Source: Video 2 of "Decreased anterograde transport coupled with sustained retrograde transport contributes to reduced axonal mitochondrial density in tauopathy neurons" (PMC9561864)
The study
The authors express GFP, GFP-tagged wild-type human tau or GFP-tagged tau with the disease-linked P301L mutation in primary cortical neurons from embryonic mice, and film mitochondria in the axons to ask how tau affects their transport and distribution.

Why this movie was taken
It is part of the live-imaging comparison of these conditions. The caption labels it GFP-Tau P301L with DsRed-Mito; Video 3 has the same caption and no video is captioned wild-type tau, so the condition is not fully certain. Red is DsRed-Mito, which labels mitochondria; the GFP channel is not visible in the frames shown. Single panel: a narrow strip along one axon. In the paper's kymographs, rightward movement is anterograde (away from the cell body) and leftward is retrograde. Confocal, 63x objective. The methods state 100 frames at 5 s intervals, but this file has 25 frames, so its real interval is unsure. No clock or scale bar.

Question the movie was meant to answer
Do mitochondria in this axon move or stay in place, and if they move, in which direction and how many?

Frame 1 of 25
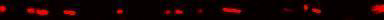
This axon spaces its mitochondria as separate organelles along a narrow process, where they supply ATP and buffer calcium far from the cell body. DsRed-Mito marks roughly a dozen: compact puncta, a few short rods lying along the axon, and some fainter ones that are probably small or out of focus. Unlabelled stretches separate them, and two or three sit close enough that they could be neighbours or one constricted organelle. The largest signal, at the distal edge if the paper's kymograph orientation applies here, is cut off by the field and may be a cluster.

In other neurons, kinesin-1, coupled through Miro and TRAK, carries mitochondria outward on microtubules, dynein carries them back, and anchors such as syntaphilin hold many in place, so a stationary majority is normal in mature axons. Tau binds those same microtubules and, in excess, can hinder kinesin. P301L weakens tau's microtubule binding and promotes aggregation, so its effect on traffic could differ from wild-type tau's. The GFP channel is not visible, so tau itself cannot be judged here.

This frame gives starting positions only. Rod shape does not reveal whether a mitochondrion is moving or docked; the test is which ones leave these positions, and in which direction.

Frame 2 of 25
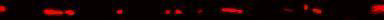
A small mitochondrion has probably slid past a larger neighbour near the proximal end, while the rest of the axon's mitochondria stay put. The two-part DsRed-Mito group has left its starting place and its order has flipped: the smaller part lay behind the large body, and a thinner part now lies ahead of it, almost touching the next short rod. One constricted organelle or a tethered pair travelling as a unit would have kept its order, so the parts probably moved separately, the large body advancing about half its own length and the small one farther. The thin part could instead have been hidden within the large body at the start, with the rear punctum hidden there now. Because the other mitochondria hold position, drift of the whole axon cannot explain the move.

If the paper's kymograph orientation applies, this is anterograde transport, probably driven by kinesin-1 through Miro and TRAK, so the microtubules here can still support outward movement whichever tau is expressed. Speed cannot be given without a scale or a sure interval. Close contact with the stationary rod does not show fusion: the mover may pass it, stop there or join it. The others may be anchored or only pausing.

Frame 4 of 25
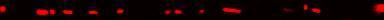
The proximal mitochondria are now separating, and traffic there appears to run both ways. A short DsRed-Mito rod appears well ahead of the rod that last looked almost touched, while a rod still occupies that old site. Probably the mover slid past: the rod briefly lengthened into an overlapping, two-part shape before the new one emerged beyond it. The resident could instead have left and been replaced, since the label does not identify individuals. Either way, one mitochondrion moved anterograde if the kymograph orientation holds.

Behind it, the large body first edges forward and then drops back by roughly three quarters of its own length, so it has reversed direction while its neighbours stay still. Such reversals are known where kinesin and dynein share a cargo. A small punctum now stands just ahead of the large body. It may have been hidden in that body's outline or have separated from it, and the overlap makes fission and the separation of neighbours indistinguishable. The more distal mitochondria essentially hold position, so motility is confined to a small minority.

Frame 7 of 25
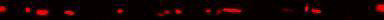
Two mitochondria are now travelling in opposite directions, each past a neighbour that stays put. The rod that emerged ahead of the proximal group reaches the next punctum, merges with it briefly in outline, and continues across the bare stretch to the next pair, while the punctum keeps its place. That supports passing rather than fusion, although the mover dims, perhaps by leaving focus. If the kymograph orientation holds, this is a sustained anterograde run, probably kinesin-driven, with shorter steps near the end.

The small punctum beside the large proximal mitochondrion disappears into its outline and then emerges on the other side, moving retrograde more slowly, probably on dynein. The large body, after its recent step back, only jitters here and ends where it began, so this retrograde run belongs to the small punctum alone.

Farther out, one punctum creeps anterograde by about its own length. Another comes in from the side edge of the strip and lies beside the long rod one frame later; it may belong to this axon or to a neurite crossing it. The rest hold position, consistent with docking.

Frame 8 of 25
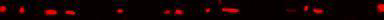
The large proximal mitochondrion makes another directed move, so it is mobile rather than anchored. It advances more than half its own length toward the next rod, which hardly shifts, while its former small partner continues the other way and widens the gap. If the kymograph orientation holds, the large body runs anterograde, probably with kinesin engaged, as the small punctum goes retrograde, probably on dynein. Neighbours moving oppositely rule out drift. After its earlier advance and step back, the large body had paused, perhaps with opposing motors balanced.

The dim mitochondrion that had crossed the bare stretch is no longer separate. The farther member of the pair it reached now carries about half as much DsRed-Mito signal again, while the nearer member keeps about its usual signal, so the traveller has probably passed the nearer one and lies over the farther one; fusion is not shown. The punctum beside the long rod now sits at the opposite side edge of the strip. It has crossed the axon's line rather than followed it, so it probably belongs to a neighbouring neurite. Most others hold position, so transport remains bidirectional but limited to a few organelles.

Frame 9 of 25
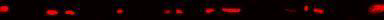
The retrograde mitochondrion appears to have finished its run through this stretch, while the distal group now extends toward the cell body. The small punctum behind the large proximal mitochondrion is gone from its site, and the body at the proximal edge is larger and brighter. The punctum has probably reached it in one longer step, consistent with dynein transport; overlap and fusion look alike here, and loss of focus is possible.

At the distal edge, DsRed-Mito now reaches farther inward as a fainter, tapered end. One mitochondrion may be entering retrograde, or the cluster may be stretching or shifting; the cropped edge leaves this open.

The punctum before the long rod has become a short rod with about twice its former signal, while the pair's farther member loses the extra signal it had just gained. The dim anterograde traveller has therefore probably moved on from one to the other. The large proximal mitochondrion barely advances, so its move has slowed or paused. Most others remain in place.

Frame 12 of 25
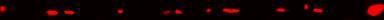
The anterograde traveller has resumed its run and passed the long rod. The rod-shaped signal before the long rod shrinks back to a punctum, the long rod briefly extends toward the cell body, then a short mitochondrion emerges beyond it and crosses much of the next bare stretch in one frame interval. This supports my earlier suggestion that the dim traveller had joined that punctum only in outline. Both neighbours remain, favouring passage over lasting fusion, though fission of the long rod is not excluded. If the kymograph orientation holds, kinesin probably drives this fast phase. A faint mitochondrion ahead creeps retrograde until the bright one occupies its position, where they may overlap.

At the proximal edge, the enlarged body shrinks again, consistent with some of its contents leaving toward the cell body. The distal cluster abruptly broadens and brightens while the others do not; mitochondria may have entered or come into focus, and one frame cannot establish swelling. Most others, including the large proximal mitochondrion, stay put.

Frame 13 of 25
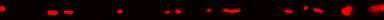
A large mitochondrial body has left the distal cluster and is heading toward the cell body, if the kymograph orientation holds. This bulky, bright DsRed-Mito structure now sits in a stretch that was empty one frame earlier, while the cluster behind it is slimmer, so departure explains both changes better than a shift in focus. It covered more than its own length in one interval, a fast run probably driven by dynein. The cluster's sudden broadening in my last note was therefore probably this cargo overlapping it, rather than swelling. Its rounded outline could be a compact mitochondrion, several moving together, or mitochondrial material inside a degradative organelle; DsRed-Mito alone cannot tell.

The anterograde traveller continues toward the next pair, but with a much shorter step than before, so the two cargoes are converging from opposite sides of that pair. The remaining mitochondria essentially hold position, consistent with docking.

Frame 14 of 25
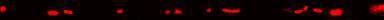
The two moving cargoes keep converging on the distal pair from opposite sides. If the kymograph orientation holds, the anterograde traveller advances about one body length and now touches the pair's nearer punctum, which has not moved. A faint DsRed-Mito spot is left close to where the traveller was. It is probably the dim mitochondrion that the traveller covered two frames ago, now uncovered, which favours passage over fusion there, though a fragment left behind is possible.

The large body continues toward the cell body, probably on dynein, but covers roughly half its previous step and stops short of the pair's far member. It is also flatter and longer along the axon. A compact mitochondrion being stretched or turned could do this, as could a group of mitochondria spreading out, so its identity stays open. The distal cluster does not refill its shape, consistent with real departure. All other mitochondria hold position, so motility is still limited to these two.

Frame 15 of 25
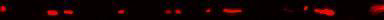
The two opposing cargoes have now met at the distal pair. If the kymograph orientation holds, the large body has moved retrograde by a little over half its length, probably still on dynein, and its leading end overlaps the pair's far member. The joined DsRed-Mito outline keeps a thinner part toward the cell body and a thicker, laterally offset part behind. That suggests two organelles lying alongside each other in the axon rather than one fused mitochondrion, though contact or fusion cannot be excluded.

The anterograde traveller has vanished from its place beside the pair's nearer punctum, which remains. It has probably slipped past this neighbour and entered the joined outline, so three mitochondria may overlap there. Loss of focus or a reversal with dimming is also possible; the faint spot behind is still present. What emerges on each side should show whether the cargoes pass or stop. The other mitochondria essentially hold position.

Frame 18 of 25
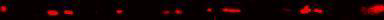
The two opposing cargoes have passed each other, and both continue their original runs. If the kymograph orientation holds, a small mitochondrion first emerged on the distal side of the joined outline, then a dimmer, blurred signal appeared farther out and now abuts the distal cluster. This is most likely the anterograde traveller, which supports my suggestion that it had slipped into the overlap. The dimming leaves identity uncertain, and an inward extension of the cluster could contribute.

The large body barely advanced at first while overlapping the pair's far member, then jumped by more than its own length to the nearer punctum's site. The far member reappears behind it, close to its old position, so passage is favoured over lasting fusion. The slow phase may reflect crowding or a brief motor pause before dynein resumed pulling. The nearer punctum is now hidden within the body's irregular outline, or being carried along. The more proximal mitochondria remain in place, consistent with docking.

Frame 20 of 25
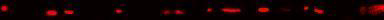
The large body has cleared the distal pair and is now in its fastest run since it left the cluster, toward the cell body if the kymograph orientation holds. It moves a little over its own length in the first interval and more than twice its length in the next, probably because dynein pulls steadily. The nearer punctum reappears at its old site, so it had only been hidden. The faint spot is covered and then uncovered in the same way, so repeated passage without lasting fusion is the best reading.

In the open stretch the cargo is a smooth, short rod, slimmer than before and with only about half the DsRed-Mito signal it had before reaching the pair. Overlap cannot account for this, because it was already bulky while alone, and bleaching cannot either, because its neighbours dimmed little. It may have turned or changed depth, or some of its material may have stayed behind unseen; the pair's members are no brighter. A compact mitochondrion, a smaller group and a degradative organelle all remain possible.

The dim anterograde signal stays against the distal cluster, which suggests a pause there. A punctum again comes in from the strip's side edge beside the long rod and soon fades, as one did earlier, so a neighbouring neurite probably crosses there. The proximal mitochondria remain in place.

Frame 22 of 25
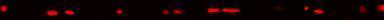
The large body keeps up its fast run toward the cell body, if the kymograph orientation holds, and passes the long rod almost without slowing. It first overlaps the rod's distal half, making it longer and thicker at that end, then appears beyond it against the next punctum, while the rod regains its former length. Each step is roughly two of the cargo's own lengths, consistent with sustained dynein transport. Passage is again favoured over lasting fusion, though exchange during contact cannot be seen. Because this neighbour barely delays it, crowding alone now looks a weaker explanation for its slowdown at the distal pair; a motor pause there is at least as likely.

The faint mitochondrion in the bare stretch creeps retrograde, much more slowly. The distal cluster draws back toward the field edge, leaving the paused dim mitochondrion clearly separate; some of its contents may be moving outward, but the crop hides their fate. The others stay docked or paused.

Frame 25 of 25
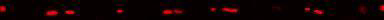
The large body continues its run toward the cell body, if the kymograph orientation holds, and reaches the next pair. It clears the punctum with a step about half as long as its previous ones and then makes steps about two thirds as long, so dynein-driven transport continues but more slowly than in the open stretch. It overlaps the pair's distal member, which then reappears as the proximal member brightens and lengthens. The cargo has probably passed one neighbour and now lies over the other; the movie ends before showing whether it stops, fuses or continues.

The faint mitochondrion in the bare stretch steps farther retrograde, then partly returns. It ends near where this interval began but still more than its own length closer to the cell body than it sat for most of the movie, so it has made a small, hesitant net retrograde move. The punctum before the long rod makes a short anterograde step at the end. The large proximal mitochondrion steps back once and recovers, and the dim distal one stays paused.

Overall, most mitochondria hold position, while one clear long run goes each way, the anterograde one less certainly traced. Microtubules here still support bidirectional transport, but one axon cannot reveal tau's effect.

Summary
This axon keeps most of its mitochondria in place as local sources of ATP and calcium buffering, while motors move a few along microtubules. DsRed-Mito marks roughly a dozen bodies. Times are frame numbers because the interval is unsure; directions assume the paper's kymograph orientation.

By frame 4 one mitochondrion had left the proximal group. It ran anterograde, passing neighbours, and probably reached the distal cluster's edge by frame 18, though it dimmed or was hidden several times and its identity is inferred. A small punctum went retrograde, probably reached the proximal edge by frame 9 and had left by frame 10. The large proximal mitochondrion shuttled: forward in frames 1–3, back at frame 4, forward again in frames 7–9, then almost still. At frame 13 a large body left the distal cluster. It ran retrograde, slowed near the distal pair in frames 14–17, then accelerated and reached the middle pair by frame 25.

In other neurons, kinesin-1 drives outward and dynein inward runs, linked through Miro and TRAK, while anchors such as syntaphilin hold docked mitochondria (PMC8077471); none was labelled here.

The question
Most mitochondria stay in place; a minority move, in both directions. I count two long runs: one anterograde (frames 2–18, identity less certain) and one retrograde (frames 13–25, clear). Shorter displacements are made by the small proximal punctum (retrograde, frames 4–9), the large proximal mitochondrion (both ways, small net anterograde), the punctum near the long rod (anterograde, frames 3–7) and the faint mitochondrion (retrograde, frames 21–25). About eight hold position or only wobble. Two puncta that enter from the strip's side by the long rod (frames 6–8 and 18–19) probably belong to a crossing neurite and are not counted.

The movie answers partly. Direction depends on the kymograph orientation, overlaps and cropped edges blur the count, and speeds cannot be given. The study's GFP-only axon (Video 1) is visibly busier: about 38% of its mitochondrial signal lies away from its usual position in a given frame, against 25% here. Video 3, captioned like this one, gives 32%, so axons differ within a label. With one axon each, tau unseen and the condition uncertain, this says nothing firm about P301L. Elsewhere, P301L knock-in cortical neurons kept a normal stationary share of about 80% (PMC4684147), whereas P301L-expressing neurons were reported to lose anterograde but not retrograde transport (PMC12742987).

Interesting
First, moving mitochondria repeatedly overlap docked ones and separate, as at the distal pair (frames 15–20) and long rod (frames 21–22). Passage without lasting fusion is likely, but brief content exchange would be invisible. Photoactivating matrix GFP in the mover (with untagged tau) would show whether its neighbours gain signal.

Second, the large retrograde body is bulky when it leaves the cluster and a slim rod by frame 20, with about half its earlier signal while its neighbours dim little. It may have turned or changed depth, shed material, or been several organelles, or a degradative cargo on its way to the soma; my confidence is low. Imaging in depth with LC3, LAMP1 and a pH-sensitive mitochondrial reporter would distinguish these.

Third, that body slows before it touches the distal pair but barely slows at the long rod, so crowding alone explains little. Motor pausing or a local obstacle, such as a tau-rich patch or microtubule end, could explain this, but one slowdown is weak evidence. Imaging tau and EB3 together with mitochondria would show whether pauses recur at such sites.

